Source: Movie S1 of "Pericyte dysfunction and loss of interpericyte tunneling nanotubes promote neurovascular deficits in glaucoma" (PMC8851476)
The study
The authors raise pressure in one eye of adult mice by injecting magnetic microbeads into the anterior chamber; sham controls receive a saline injection. They then image the retina of living, anaesthetised mice through the sclera with a two-photon microscope, and study pericytes, capillaries and neurons.

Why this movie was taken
It shows how blood flow is measured in one capillary of a sham-operated eye (label "Sham"), as the control for the high-pressure eyes. The plasma is filled with a fluorescent dye injected into the blood (green; the exact dye and mouse line are not stated for this movie). Red blood cells do not take up the dye, so they appear as dark shadows. The red number is a counter added by the authors for cells crossing a fixed location. Single panel; the printed clock runs from 0.0 to 1.0 s. The legend gives 25 frames per second, the methods 40 Hz scanning. White scale bar 5 µm.

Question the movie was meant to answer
Can single red blood cells be seen and counted as they pass through one capillary, and how many pass per second in a control eye?

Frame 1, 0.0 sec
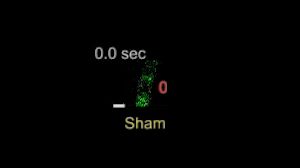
A retinal capillary carries red blood cells in single file through an endothelial tube that the dyed plasma shows to be about 5 µm wide. A mouse red cell is wider than that at rest (about 6.7 µm, PMC8842443), so it must fold or elongate to pass. Pericytes wrap the endothelium and can narrow the tube by contracting. Because resistance rises steeply as the bore shrinks, a small contraction can slow or stop the cells that bring oxygen to retinal neurons. Neither pericytes nor endothelium is labelled here, so only the lumen is seen. The study asks whether raised eye pressure disturbs this supply; this sham eye gives the baseline, measured as cells passing one point per second.

At the start the capillary is open and holds both plasma and cells. Plasma fills one end of the segment and forms a short plug farther along, while the dim stretch of about 6 µm between them is probably a red cell excluding the dye. Faint dye along both sides of that stretch fits the thin plasma layer that lubricates a cell against the wall. A second dim stretch beyond the plug may be another cell, though sparse signal blurs its limits. The count is zero, and one frame cannot show flow or its direction.

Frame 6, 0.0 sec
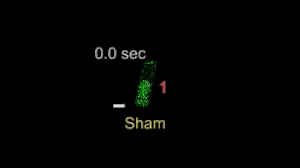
The capillary is perfused: one red cell has cleared the counting point, driven by the pressure difference between its arteriolar and venular ends. The cell's dye-free shadow now lies 6–7 µm farther along the vessel, and the plasma plug ahead of it and the plasma edge behind it have shifted by about the same amount. This shared displacement suggests flow away from the end where plasma first filled the lumen, and supports the earlier reading of that dim stretch as a red cell. The change appears as one jump, so the cell's path was not sampled. At 25 scans per second, the speed is about 0.17 mm/s.

A plasma column at least 11 µm long now follows the cell, so the next one is not close behind. Such uneven spacing probably arises where upstream branches divide cells and plasma unequally, making oxygen delivery pulsed at the scale of single cells. The lumen keeps a similar width, with no sign of constriction.

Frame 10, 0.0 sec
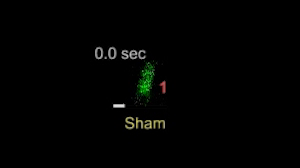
The plasma gap is passing and the next red cell is probably arriving. The first cell's shadow has left or nearly left the far end of the visible segment, and the plasma behind it now reaches almost that far, about 7–8 µm beyond its earlier front. At the upstream end, where plasma filled the lumen, a dye-poor stretch about 5 µm long has entered, as expected if a new cell displaces the plasma. The count stays at one, so this cell has not yet reached the counting point.

Both plasma edges have moved the same way as before, strengthening the case for one direction of flow. The jump corresponds to roughly 0.18–0.19 mm/s, similar to the previous step, with no sign of a stall.

Both ends of the gap can now be placed: about 14 µm of plasma separates the two cells. Until the next cell passes, nearby tissue probably draws mainly on oxygen already unloaded, because plasma carries little. The lumen shows no clear narrowing.

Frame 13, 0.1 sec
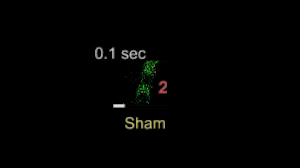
The capillary now delivers its second red cell, with a third probably close behind. The cell that was entering upstream has been carried past the counting point, and its dye-poor shadow, about 4–5 µm long, lies between two plasma plugs as the count reaches two. The rear edge of the long plasma gap has advanced about 9 µm in one jump, or roughly 0.23 mm/s. This is faster than the two steps before it, so flow continues without a visible stall.

Only about 4–5 µm of plasma separates this cell from the next dark stretch, against about 14 µm ahead of it, so oxygen carriers arrive unevenly even though plasma keeps moving. Plasma arches over the front of that incoming stretch and runs down both sides. This fits a rounded leading end, as in the bullet and parachute shapes red cells adopt in other capillaries, and a lubricating plasma layer at the wall, although the sparse signal leaves its shape uncertain. The lumen shows no clear constriction.

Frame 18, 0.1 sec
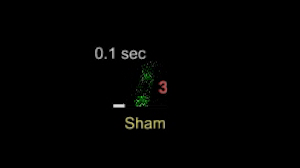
The capillary passes its third red cell soon after the second, so oxygen carriers now arrive closer together than before. The dark stretch that was entering upstream has moved past the counting point, and its front edge and the short plasma plug ahead of it have advanced about 6 µm. In one scan this is about 0.15 mm/s, slower than the last step but close to the first. One interval cannot show whether the flow truly slowed.

This shadow is about 6–7 µm long, against 4–5 µm for the second cell. The third cell may be more elongated or turned differently, or two cells may lie nearly touching; the authors count one. Sparse dye along its sides again fits a thin plasma layer at the wall. The second cell probably occupies the dim stretch at the downstream end. Fresh plasma at least 4 µm long follows the third cell, and the lumen shows no clear narrowing.

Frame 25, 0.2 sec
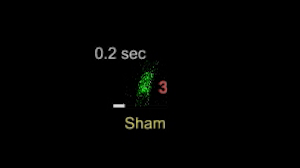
The capillary carries its third red cell out toward the downstream end and brings a plasma column about 10 µm long behind it, so delivery pauses again and the count holds at three. The column's front has advanced about 11 µm in two successive jumps of roughly 6 µm and 5 µm. Flow therefore averages about 0.14 mm/s, a little below the first steps but steady, so the slower step in the last interval was not the start of a stall.

Upstream, the plasma now gives way to a dye-poor stretch about 5 µm long so far, probably a fourth cell that has not yet been counted. Sparse dye persists along both its sides, as expected for plasma between cell and wall. Plasma gaps of about 14, 4–5 and now 10 µm show irregular cell spacing while the lumen shows no clear narrowing. This suggests that spacing, more than a change in bore, sets these short-term variations in delivery.

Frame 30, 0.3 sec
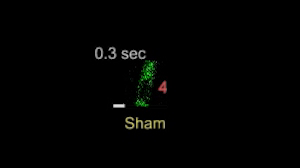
The capillary delivers its fourth red cell, ending the pause left by the 10 µm plasma column. The dye-poor stretch waiting upstream has moved past the counting point, and the plasma edge ahead of it has advanced about 6 µm. This is about 0.15 mm/s, within the earlier range, so the pressure difference still drives flow without a visible stall. The third cell has probably left the segment, since plasma now reaches its downstream end.

This shadow is about 8–9 µm long, the longest so far. A mouse red cell holds only about 50 fL (from other work), too little to fill that length of a 5 µm tube, so this is either one thin, folded cell or two nearly touching; the authors count one. Dye along both sides fits a plasma sleeve. Fresh plasma follows, and the lumen shows no clear narrowing. Four cells in about 0.3 s suggests a provisional 13 per second.

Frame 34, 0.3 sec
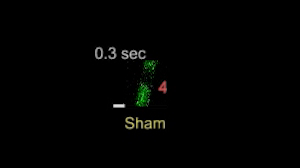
The capillary is moving its fourth red cell downstream and drawing in plasma behind it, so oxygen delivery enters another pause and the count holds at four. The plasma edge behind the cell has advanced about 7 µm in one jump and the edge ahead about 5–6 µm. Their mean gives roughly 0.16 mm/s, within the earlier range and with no sign of a stall.

The cell's shadow stays long, about 7–8 µm, and the difference from the earlier 8–9 µm is no larger than the blur of its edges. It therefore travels nearly unchanged, which fits either one stretched cell holding its shape or two nearly touching cells carried together. At least 9 µm of plasma now follows and still fills the upstream end, so no fifth cell has entered view. The lumen stays about 5 µm wide there, so a gap in cell supply, not local narrowing, explains the pause.

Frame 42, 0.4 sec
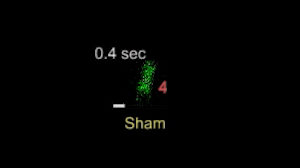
The capillary clears its fourth red cell and carries a long plasma column past the counting point, so oxygen delivery stays in the pause and the count holds at four. The cell's shadow first reached the downstream end and has now left or nearly left, because plasma almost fills that end. The column is about 13–14 µm long, similar to the gap after the first cell.

Flow moved in two jumps: the column's front advanced about 4 µm, then 6–7 µm, an average of about 0.13 mm/s. The first step, near 0.1 mm/s, is the slowest so far, but flow recovered in the next scan, so it did not become a stall.

Upstream, a dye-poor stretch about 5 µm long has entered, probably the fifth cell, with sparse dye along both sides. The plasma-filled lumen shows no clear narrowing, so cell spacing still best explains the pause. Four cells in about 0.4 s lowers the provisional rate to roughly 10 per second, showing how strongly uneven spacing sways short counts.

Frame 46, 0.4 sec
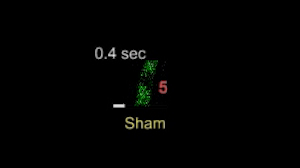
The capillary delivers its fifth red cell, ending the pause left by the 13–14 µm plasma column. The dye-poor stretch that had entered upstream has passed the counting point, and its dye-free shadow now lies between two plasma plugs, which supports reading it as a cell. The plasma edge ahead of it has advanced about 9 µm in one jump, or roughly 0.23 mm/s, among the faster steps, so the slowing in the previous interval was brief.

The cell's rear edge is slanted, making its shadow about 4 µm long at one wall and 6–7 µm at the other. It may be tilted or bent into an asymmetric "slipper", a shape red cells adopt in other capillaries, although sparse dye blurs the outline. About 8–9 µm of plasma follows with no clear sixth cell in view, so another pause begins. The lumen shows no clear narrowing, and five cells in about 0.4 s give a provisional 12 per second.

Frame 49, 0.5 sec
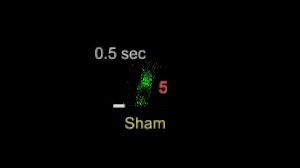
The capillary carries its fifth red cell to the downstream end while a sixth probably enters, so this pause in delivery should be short. The plasma edge behind the fifth cell has advanced about 6–7 µm in one jump, or roughly 0.16 mm/s, so flow continues within its earlier range. The fifth cell now probably occupies the dim stretch ahead of that edge.

Upstream, where plasma filled the lumen, a dye-poor shadow about 4–6 µm long has appeared. Its front bulges slightly into the plasma along the midline and is nearly level at the two sides, which fits a rounded nose pushing down the centre of the tube. Because the count holds at five, the authors do not yet score it as having crossed. Only about 7 µm of plasma separates the two cells. Dye behind the newcomer is sparse, so a further cell may or may not follow closely. Five cells in about 0.5 s gives roughly 10 per second, and the lumen shows no clear constriction.

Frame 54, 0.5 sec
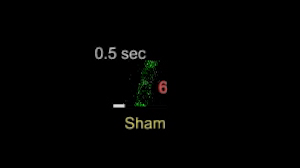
The capillary delivers its sixth red cell with a seventh probably close behind, so oxygen carriers now arrive in a tight pair after a series of pauses. The plasma edge ahead of the sixth cell has advanced about 9 µm in one jump, roughly 0.23 mm/s, among the faster steps. Its dye-poor shadow, about 5–6 µm long, now lies past the counting point.

Behind it only a faint plasma band, about 2 µm long, precedes another dye-poor stretch of 7–8 µm. The sparse dye seen earlier behind the newcomer was therefore probably this narrow gap. The second stretch is long for one cell in this bore, so it could be one elongated cell or two nearly touching. Dye persists along both its sides, consistent with a lubricating plasma sleeve in a tube still about 5 µm wide. Closer spacing together with a fast step raises cell delivery, with no visible dilation of the tube. Six cells in about 0.5 s gives roughly 12 per second.

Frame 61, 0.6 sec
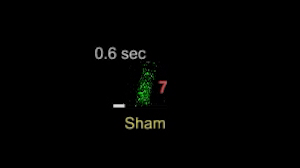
The capillary passes its seventh red cell one step behind the sixth, completing the tight pair, and then enters another pause as plasma refills the lumen. The narrow plasma band between the two cells and the plasma edge behind the seventh both advanced 8–9 µm in one jump, so the cells travelled together. The edge then moved about 5–6 µm, so flow averaged roughly 0.17–0.18 mm/s and eased in the second step without stalling.

The seventh cell's shadow stayed about 7 µm long until it reached the downstream end, which fits one elongated cell holding its shape or two touching cells; the authors count one. About 14 µm of plasma follows. Within it a patch 2–3 µm long, only partly free of dye, moves with the flow just behind the seventh cell and is not counted. It could be a platelet, or a red cell mostly out of the focal plane; a cell filling the tube would exclude more dye. No clear eighth cell and no narrowing are visible. Seven cells in about 0.6 s gives roughly 12 per second.

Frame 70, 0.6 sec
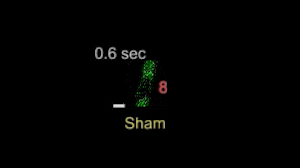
The capillary delivers its eighth red cell, ending the pause left by a plasma column about 14 µm long. The cell first appeared upstream as a dye-poor stretch, then passed the counting point, and its shadow now lies between two plasma regions as the count reaches eight. The seventh cell has probably left, since plasma fills the downstream end.

The plasma edge ahead of the eighth cell reached about 6 µm into the segment, then advanced another 5–6 µm. Flow therefore averages about 0.13–0.14 mm/s, slower than when the sixth and seventh cells passed but steady, with no stall.

The shadow is about 8 µm long with sparse dye along both walls, which fits a stretched cell in a plasma sleeve; two touching cells remain possible, though the authors count one. About 3 µm of plasma follows, and the lumen shows no clear narrowing. The eighth cell keeps the running rate near 12 per second, close to the earlier estimates.

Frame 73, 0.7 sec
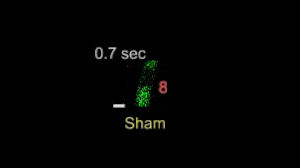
The capillary moves its eighth red cell downstream and draws plasma in behind it, so oxygen delivery pauses again and the count holds at eight. The cell's front and rear edges have both advanced about 5 µm in one jump, or roughly 0.13 mm/s, toward the low end of earlier steps.

This is the third step in a row of only 5–6 µm, after jumps of 8–9 µm as the sixth and seventh cells passed. Blurred edges would scatter single steps, so a run like this suggests that flow really slowed a little. It could reflect the heartbeat or breathing, or cells squeezing through nearby branches. Local constriction is a weaker explanation, because the plasma-filled lumen shows no clear narrowing.

The shadow is still about 8 µm long, with sparse dye along its sides, so the cell keeps its stretched form within a plasma sleeve. At least 8–9 µm of plasma follows, with no ninth cell in view. Eight cells in about 0.7 s gives roughly 11 per second.

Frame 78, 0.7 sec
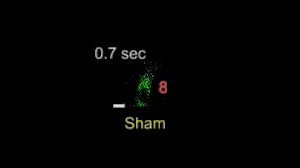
The capillary brings in its ninth red cell, so the pause behind the eighth should be short, although the count still holds at eight. The eighth cell probably fills the dim stretch at the downstream end. The plasma edge behind it has advanced about 5 µm in one jump, roughly 0.13 mm/s, so the slower phase continues without becoming a stall.

The newcomer's shadow is about 5–6 µm long, with plasma arching over its front, running down both sides and closing behind it. This is one of the clearer views of a rounded cell in a plasma sleeve. The plasma gap between the two cells has shortened from at least 8–9 µm to about 6–7 µm, across the width of the tube. The ninth cell may be catching up slightly, though blurred edges or a shape change could contribute. The lumen shows no clear narrowing.

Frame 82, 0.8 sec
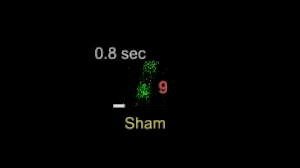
The capillary delivers its ninth red cell, and a tenth is probably entering upstream. The ninth cell's dye-free shadow has moved past the counting point, with its front and rear edges both advancing about 8–9 µm in one jump. This is roughly 0.21 mm/s, back among the faster steps, so the slower intervals just before did not build into a stall.

The shadow is about 5–6 µm long, unchanged, with sparse dye along its sides, so the cell moved as a compact body within its plasma sleeve. The eighth cell has probably left, since plasma fills the downstream end, so whether the ninth was truly catching up can no longer be tested.

About 6 µm of plasma follows before a dye-poor stretch at least 3 µm long, the likely tenth cell. The lumen shows no clear narrowing. Nine cells in about 0.8 s gives roughly 11 per second, close to recent estimates.

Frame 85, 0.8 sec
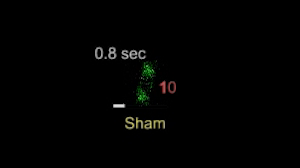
The capillary delivers its tenth red cell, about one plasma gap behind the ninth. The dye-poor stretch that was entering upstream has been carried past the counting point, and the plasma edge ahead of it has advanced 9–10 µm in one jump. This is roughly 0.23 mm/s, among the fastest steps, so the recent slow phase was transient. The new shadow lies close to where the ninth cell's was, so one jump alone could be misread as a small backward shift. The new count and the steady earlier direction favour a replacement, with the ninth cell now in the dim strip at the downstream end.

The shadow is about 6 µm long at one wall and 8 µm at the other, so this cell, like the fifth, may be tilted or slipper-shaped, though sparse dye blurs its rear edge. About 4 µm of plasma follows. Behind that the dye fades at the upstream edge, so an eleventh cell is probably just entering. The lumen shows no narrowing. Ten cells in about 0.8 s gives roughly 12 per second.

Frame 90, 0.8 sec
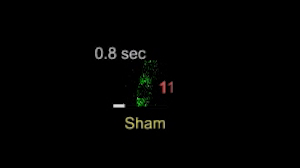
The capillary delivers its eleventh red cell right behind the tenth, so the ninth to eleventh form a close-spaced train. The plasma plug that trailed the tenth cell has advanced about 7 µm in one jump, roughly 0.18 mm/s, so flow continues within its earlier range. The tenth cell probably fills the dim stretch, about 6–7 µm long, at the downstream end.

The plug is still only about 4 µm long, which fits the eleventh cell having been the dye-poor edge just entering the segment a moment ago. Its shadow, about 6 µm long, lies between two plasma regions with dye along both walls, again fitting a deformed cell in a plasma sleeve. Its front bulges along the midline, as a rounded leading end would.

At least 3–4 µm of plasma follows, filling a lumen still about 5 µm wide, so this denser supply reflects cell spacing, not visible dilation. The running rate is now roughly 12–13 per second.

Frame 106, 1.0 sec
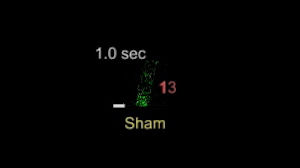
The capillary delivers its twelfth and thirteenth red cells without a stall, bringing this sham segment to 13 cells in about one second. The eleventh cell leaves, the twelfth passes with a shadow about 5–6 µm long, and the thirteenth follows behind a faint plasma band. The thirteenth now lies past the counting point, with 4–5 µm of plasma behind it.

Cells and plasma advanced together in four jumps of about 7, 6, 4 and 5 µm over 0.16 s, an average of roughly 0.14–0.15 mm/s that eases toward the end. Over the whole run, blood moved about 170 µm in 1.04 s, or 0.16 mm/s. At that speed, 13 cells per second means one cell per 13 µm, matching the shadows and gaps seen.

Single cells can therefore be counted here, though closely touching ones could be missed. The lumen showed no clear narrowing, so irregular cell spacing best explains the pulsed delivery, with modest changes in speed adding to it. One capillary over one second cannot establish a baseline for the retina.

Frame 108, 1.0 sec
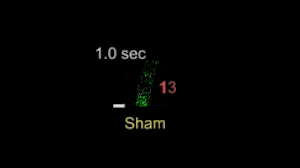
The capillary shows no new flow here: the thirteenth red cell, the faint plasma band ahead of it and the plasma behind it all keep their places, and the clock and count stay at 1.0 s and 13. This is not a stalled cell. Even the fine speckle of the dye signal is unchanged, whereas a fresh scan of a blocked vessel would still show new noise, so the last scan is simply being repeated and says nothing more about the blood.

The final tally therefore stays at about 13 cells per second for this sham segment, with no stall or clear narrowing seen while the clock was running. The recording ends with cells still passing, so whether this rate would hold over longer periods, or in neighbouring capillaries, remains open.

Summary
A retinal capillary supplies nearby neurons by carrying red blood cells in single file through an endothelial tube, here about 5 µm wide. The cells deform to fit, and dye along their sides suggests a thin plasma sleeve. Pericytes can narrow such tubes, but they are not labelled here and the lumen showed no clear constriction.

Flow kept one direction throughout. At 0.0–0.1 s the first two cells were separated by about 14 µm of plasma, and a third followed closely. Plasma columns of about 10 and 13–14 µm then made pauses around 0.2 s and 0.4 s, ended by the fourth and fifth cells. The sixth and seventh passed as a tight pair at 0.5–0.6 s. Another long plasma gap, carrying a small, partly dye-free patch that was not counted, came before the eighth, and the ninth to eleventh formed a closer train at 0.8 s. The count reached 13 by 1.0 s, when the final scan was simply repeated. Blood advanced 4–9 µm per scan, averaging 0.16 mm/s (range about 0.10–0.23), with slower phases but no stall. Irregular cell spacing best explains the pulsed delivery, with changes in speed adding to it.

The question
Yes for this capillary: single red cells can be seen and counted, and about 13 passed in one second. The clearest evidence is a dye-free shadow bounded by plasma, as for the second cell (0.1 s), the fifth (0.4 s) and the ninth (arriving at 0.7 s). After the first, each rise in the count came as one shadow's front passed about the same place. The first cell's front was already there at the start, so 12 or 13 are equally fair.

The movie answers the broader question only partly. Shadows 7–9 µm long, as for the fourth (0.3 s), seventh (0.5 s) and eighth (0.6 s) cells, could hide touching pairs. One capillary over one second cannot define a control-eye rate or show any effect of pressure. In the companion movies, single capillaries in high-pressure eyes count 7 cells in 1.0 s (two weeks) and 14 in 4.7 s (three weeks), again one vessel each.

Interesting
1. This control capillary is slow and sparse by other measurements. Mouse retinal capillaries averaged 83 cells per second in one two-photon study, where only about 1% carried 20 or fewer (PMC10266089), and about 103 in another (PMC8842443). At 25 scans per second, flow that fast would move several cells through between scans, so the method may favour slow vessels; anaesthesia or choice of vessel could also contribute. With 50 fL per cell (from other work), one cell per 13 µm gives a tube haematocrit of roughly 20%. I am confident of the low count, less so of its cause. Fast line scans across many sham capillaries would test it.

2. Red cells tend to have a rounded nose and a flatter rear. Averaged over the run, the plasma boundary at cell fronts bulged forward by about 0.7 µm at the midline, while the rears did not. This fits the parachute shapes reported for mouse retinal capillaries (PMC8842443). Slanted rears, as in the fifth and tenth cells, could be slippers, but such slants occurred either way and are near the noise. Confidence is moderate for the rounded nose and low for slippers. Cells also move while each scan is drawn, which distorts lengths somewhat. Membrane-labelled cells and faster scanning would help.

3. Flow may pulse. Speed was highest near 0.1, 0.4–0.55 and 0.8 s and lowest near 0.35, 0.6–0.75 and 1.0 s, about 2.7 cycles per second. Heart rates of 186–302 per minute (3.1–5.0 per second) were measured in anaesthetised mouse retina (PMC6516827), and breathing near 183 per minute under ketamine/xylazine (PMC8222234), so either could drive it. Three cycles cannot separate them, and confidence is low to moderate. Longer line scans with simultaneous ECG and breathing records would test it.

